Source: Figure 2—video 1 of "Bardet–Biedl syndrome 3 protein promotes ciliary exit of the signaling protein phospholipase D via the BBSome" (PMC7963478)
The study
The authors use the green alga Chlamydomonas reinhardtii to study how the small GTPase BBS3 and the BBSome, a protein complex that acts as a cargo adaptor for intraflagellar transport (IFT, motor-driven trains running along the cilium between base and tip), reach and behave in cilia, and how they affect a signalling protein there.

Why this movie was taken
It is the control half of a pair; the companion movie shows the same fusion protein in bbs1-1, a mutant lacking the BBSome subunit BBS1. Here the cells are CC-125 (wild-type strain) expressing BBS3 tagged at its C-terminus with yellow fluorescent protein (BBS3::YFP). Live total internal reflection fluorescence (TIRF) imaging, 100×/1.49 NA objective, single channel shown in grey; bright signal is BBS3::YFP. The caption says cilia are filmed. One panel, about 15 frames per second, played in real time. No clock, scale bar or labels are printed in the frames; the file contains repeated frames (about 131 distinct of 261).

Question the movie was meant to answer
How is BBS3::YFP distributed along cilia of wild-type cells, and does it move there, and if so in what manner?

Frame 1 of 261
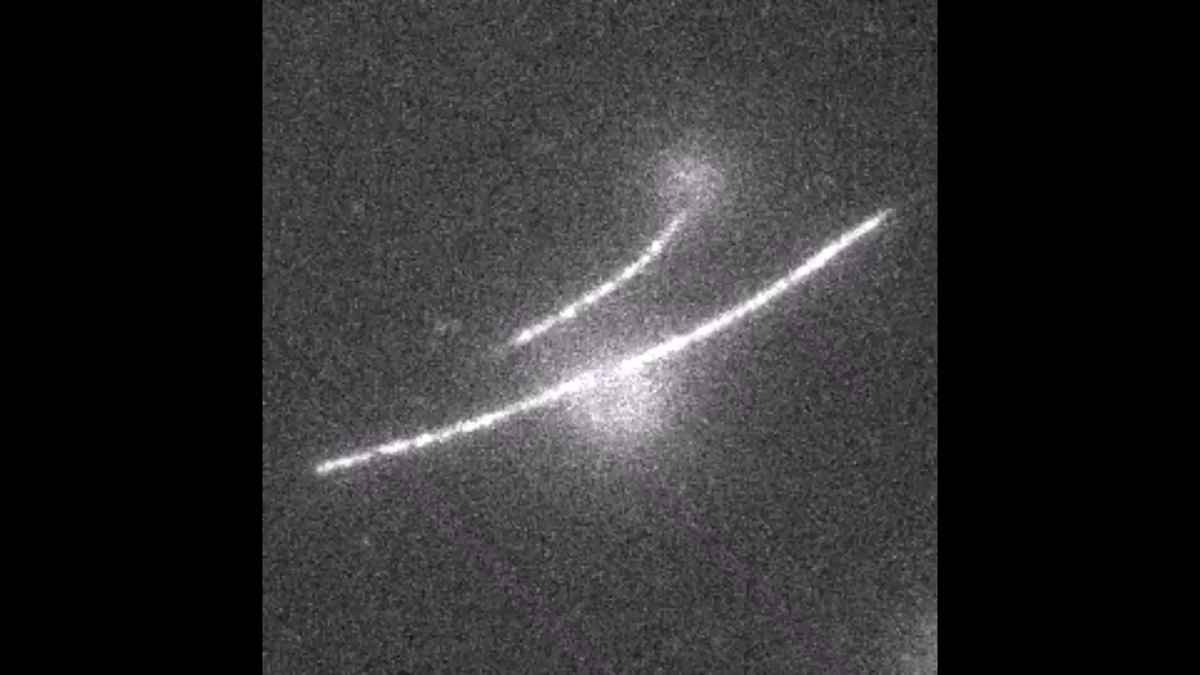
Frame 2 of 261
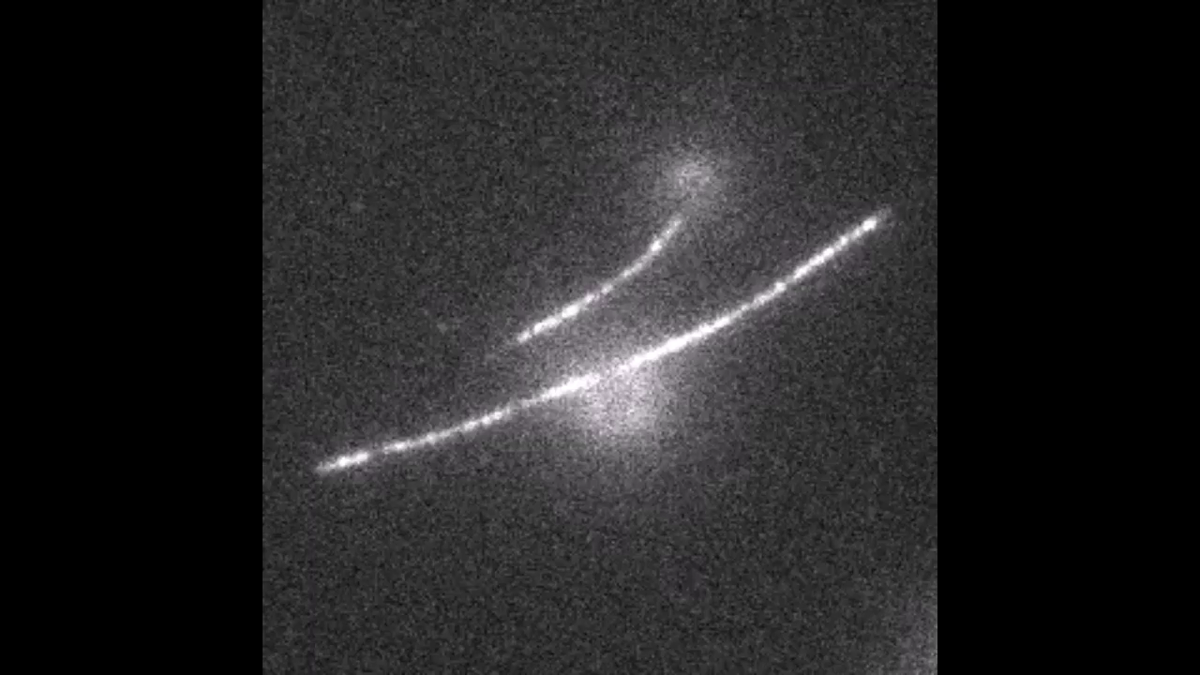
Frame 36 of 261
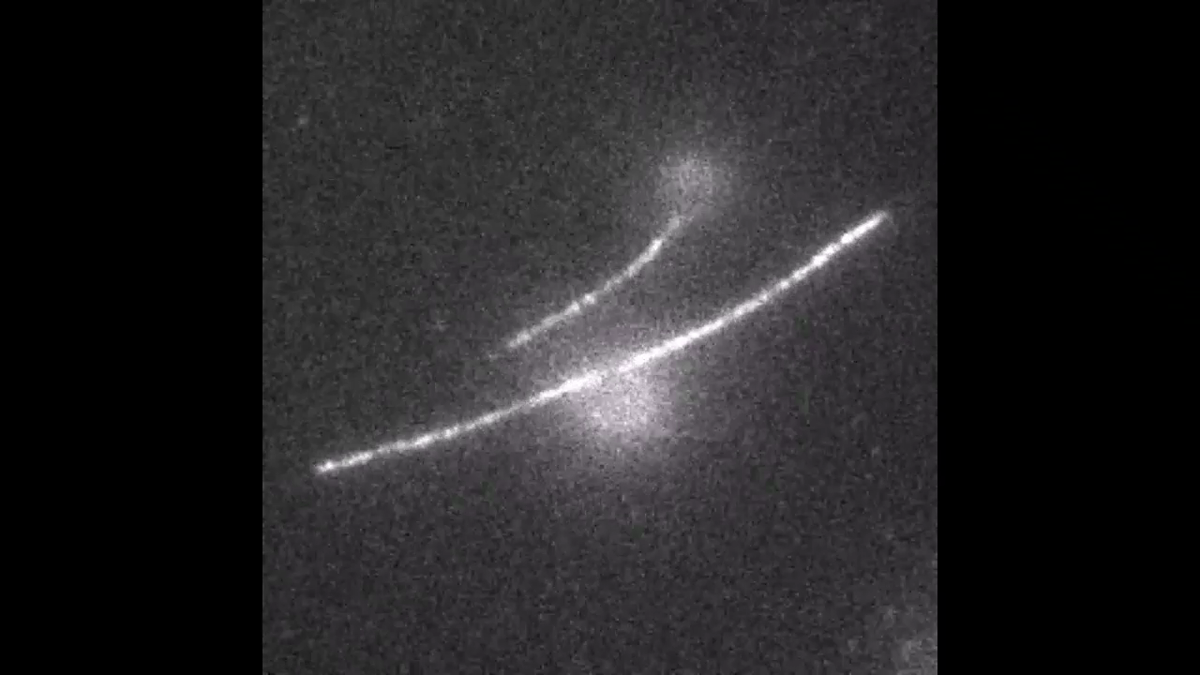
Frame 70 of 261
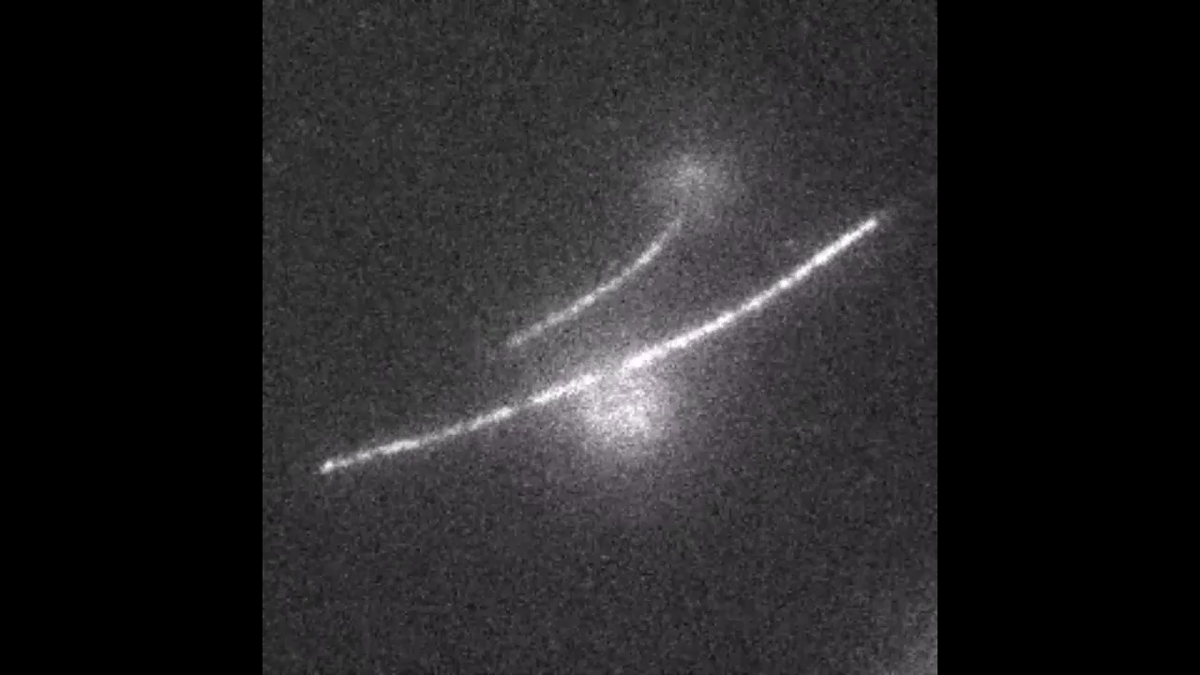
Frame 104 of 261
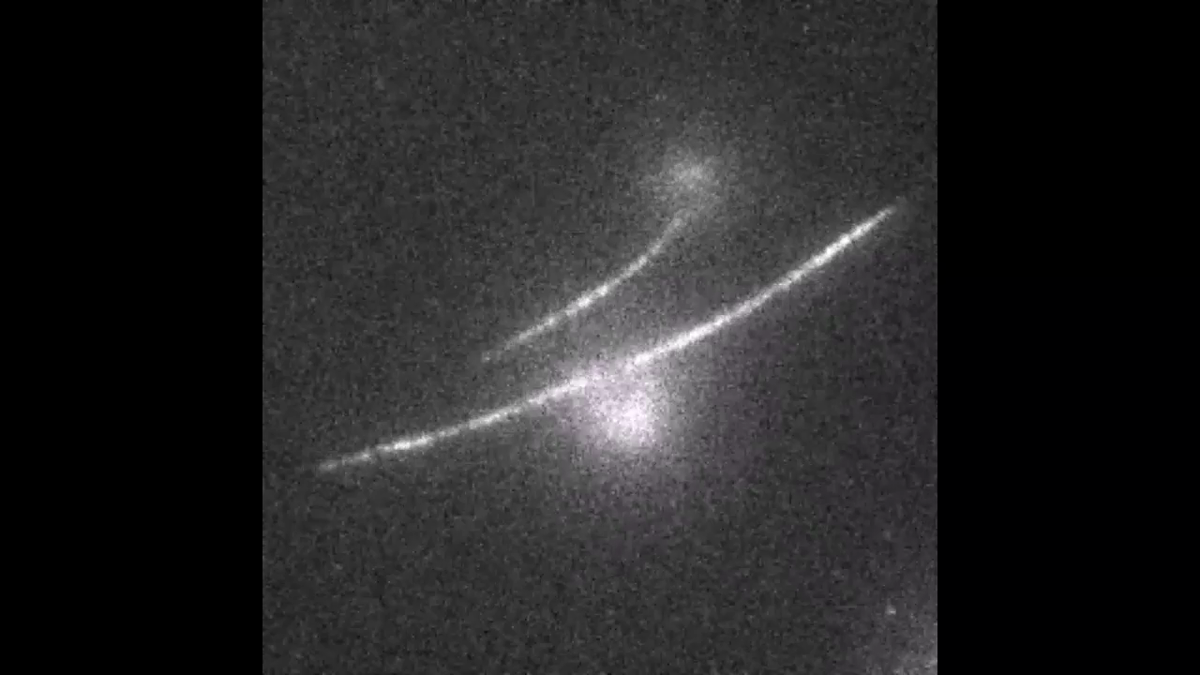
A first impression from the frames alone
A large ciliary BBS3 pool shows no train-like movement, apparently uncoupled from the BBSome it is thought to recruit. Seen: BBS3::YFP forms a continuous line in each cilium, and no bead can be followed steadily toward tip or base; bright spots flicker in place. Known: the Chlamydomonas BBSome rides IFT trains at about 2-3 µm/s, and GTP-bound BBS3 can recruit it. Inference: most BBS3 moves by diffusion and is not stably bound to moving BBSomes, so binding would have to be brief, confined to certain places such as the tip or base, or limited to a small fraction hidden by the bright pool. This is probably the movie's intended answer, but the mismatch between effector and GTPase behaviour needs a mechanism.

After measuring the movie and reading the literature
Ciliary BBS3 shows no train-like movement
In all three algal cilia filmed, no BBS3 protein could be seen riding the motor-driven trains that carry its partner complex, the BBSome, a result that the source paper itself reports and plots.

The BBSome rides intraflagellar trains along the Chlamydomonas cilium, and BBS3 is the GTPase that recruits it. The first reader saw BBS3::YFP as a continuous line with no spot running to tip or base, and asked why GTPase and partner behave so differently. Not tested in any movie: BBS3 and BBSome together, nucleotide state, or diffusion itself.

The observation holds in 3 of 3 cilia. With repeated frames removed, kymographs show only horizontal bands and speckle. Summing signal along slopes at train speed gives 1.15-1.18 times the shuffled value, about equal in both directions. BBS5::YFP, a BBSome subunit, gives 3.3-4.1 on the same measure, with tracks obvious by eye. BBS5's pattern, added to these kymographs, is detected at 5% of the signal and missed at 2%. So a small train-riding share is not excluded.

It repeats by eye in the 8 cilia of four other BBS3 movies. By score, six are clean: bbs1-1, a second BBS3::YFP cell and the GTP-locked mutant. The rescued knockdown is a weaker test: one cilium scores 1.66, though a zero-speed line scores 1.71.

The interpretation is half right. Uncoupling of the bulk pool from moving BBSomes is well supported. Wild-type BBS3::YFP from cilia sediments mostly apart from BBSomes and pulls none down unless GTPgammaS is added. My inference that the resting pool is largely GDP-bound is only even odds: the authors argue the opposite, and BBS3::YFP from cell bodies does pull down BBSome subunits. 'Moves by diffusion' is not shown. The banding still correlates at 0.56-0.69 after 6.7 s, and bright and dim sites bleach almost alike; immobile protein, or mobile protein over uneven coverslip contact, both fit. The flicker is mostly single-frame noise.

All this is in the source paper. It states that BBS3 does not undergo IFT and likely diffuses, plots this movie's kymogram, asks where BBS3 binds the BBSome and proposes the tip. The nearest independent paper I opened shows the opposite in mouse olfactory cilia, where BBS3 moves with BBS4 particles. Only the detection limit is added here.

What is left is narrow. GTP-locked BBS3 co-sediments with BBSomes, yet neither of its two filmed cilia shows trains that injected tests would reveal. Two-colour imaging of BBS5 with the mutant would tell whether BBSomes are held off trains or bind it after lysis. The authors flag part of this as unknown. I score it low.

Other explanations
1. BBS3 binds BBSomes only at the tip, the authors' model. For: binding needs GTP and no shaft transport is seen. Against: whole-cilium pull-downs cannot locate binding, and no tip test was run here. About 0.25; can coexist with the main explanation.
2. A small train-bound fraction hidden in a bright pool. For: 2% of signal would be missed; tagged protein is added to native protein in CC-125. Against: nothing excludes it. Fig 4-video 3 in knockdown cells is a weak test: scores 1.33/1.44 and 1.66/1.42, v=0 1.66-1.71, so peaks of 0.2 of the pool would barely be noticed there. About 0.4 as a minor companion.
3. The tag blocks BBSome binding. Against: tagged A73L pulls down BBS1 and BBS5, and so does tagged wild-type BBS3 from cell bodies. About 0.04.
4. Imaging too slow, compressed or bleached. Against: BBS5::YFP tracks are plain in the same paper's TIRF, and injected trains are recovered in these kymographs. About 0.03.
5. A substantial immobile pool. For: pattern persists 6.7 s. Against: pattern contrast is only about 5% (CV) in Fig 4-video 1, so it varies between cells of the same kind. Bleaching of bright and dim sites (0.41/0.37, 0.49/0.46, 0.50/0.46) does not decide. Membrane-coverslip distance could make bands. About 0.2.

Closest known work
PMC7963478 (source; passages read, figures opened): same result and same question; lacks a stated detection limit, which is all that is added here.
PMC4284812 (nearest independent paper; passages read): BBS3:GFP in mouse olfactory cilia moves in discrete bidirectional tracks and appears on all BBS4 particles; opposite behaviour. The source paper cites this contrast.
PMC5145144 (passages read): C. elegans RAB-28, another small GTPase, rides trains when GTP-locked, not when GDP-locked, and also diffuses freely.
PMC4518664 (meeting abstract read in full): IFT27 proposed to load GTP on ARL6 at the tip; no BBS3 movement shown.
PMC7018513, PMC7311171 (search abstracts only): structures of ARL6-bound BBSome.

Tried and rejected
Static-pattern subtraction to reveal hidden trains; late bleached half; velocity spectra against shuffled frames; bleaching of bright versus dim sites (did not discriminate). Results that leaned against my reading: one bbs1-1 cilium scores 1.27-1.33 anterograde vs 1.19-1.21 retrograde, but those cells lack the BBSome in cilia, so it cannot be BBSome-borne BBS3; A73L 1.29-1.35 anterograde, matched by retrograde and raised at v=0; one Fig 4-video 3 cilium at 1.66, with v=0 higher still at 1.71, so slow pattern change rather than clear transport, but a small moving part cannot be excluded there. Fig 4-video 1 full length 1.17-1.24 in both directions, and injected trains were recovered. Not opened: Fig 4-video 4, Fig 6-video 2 (movie limit reached).

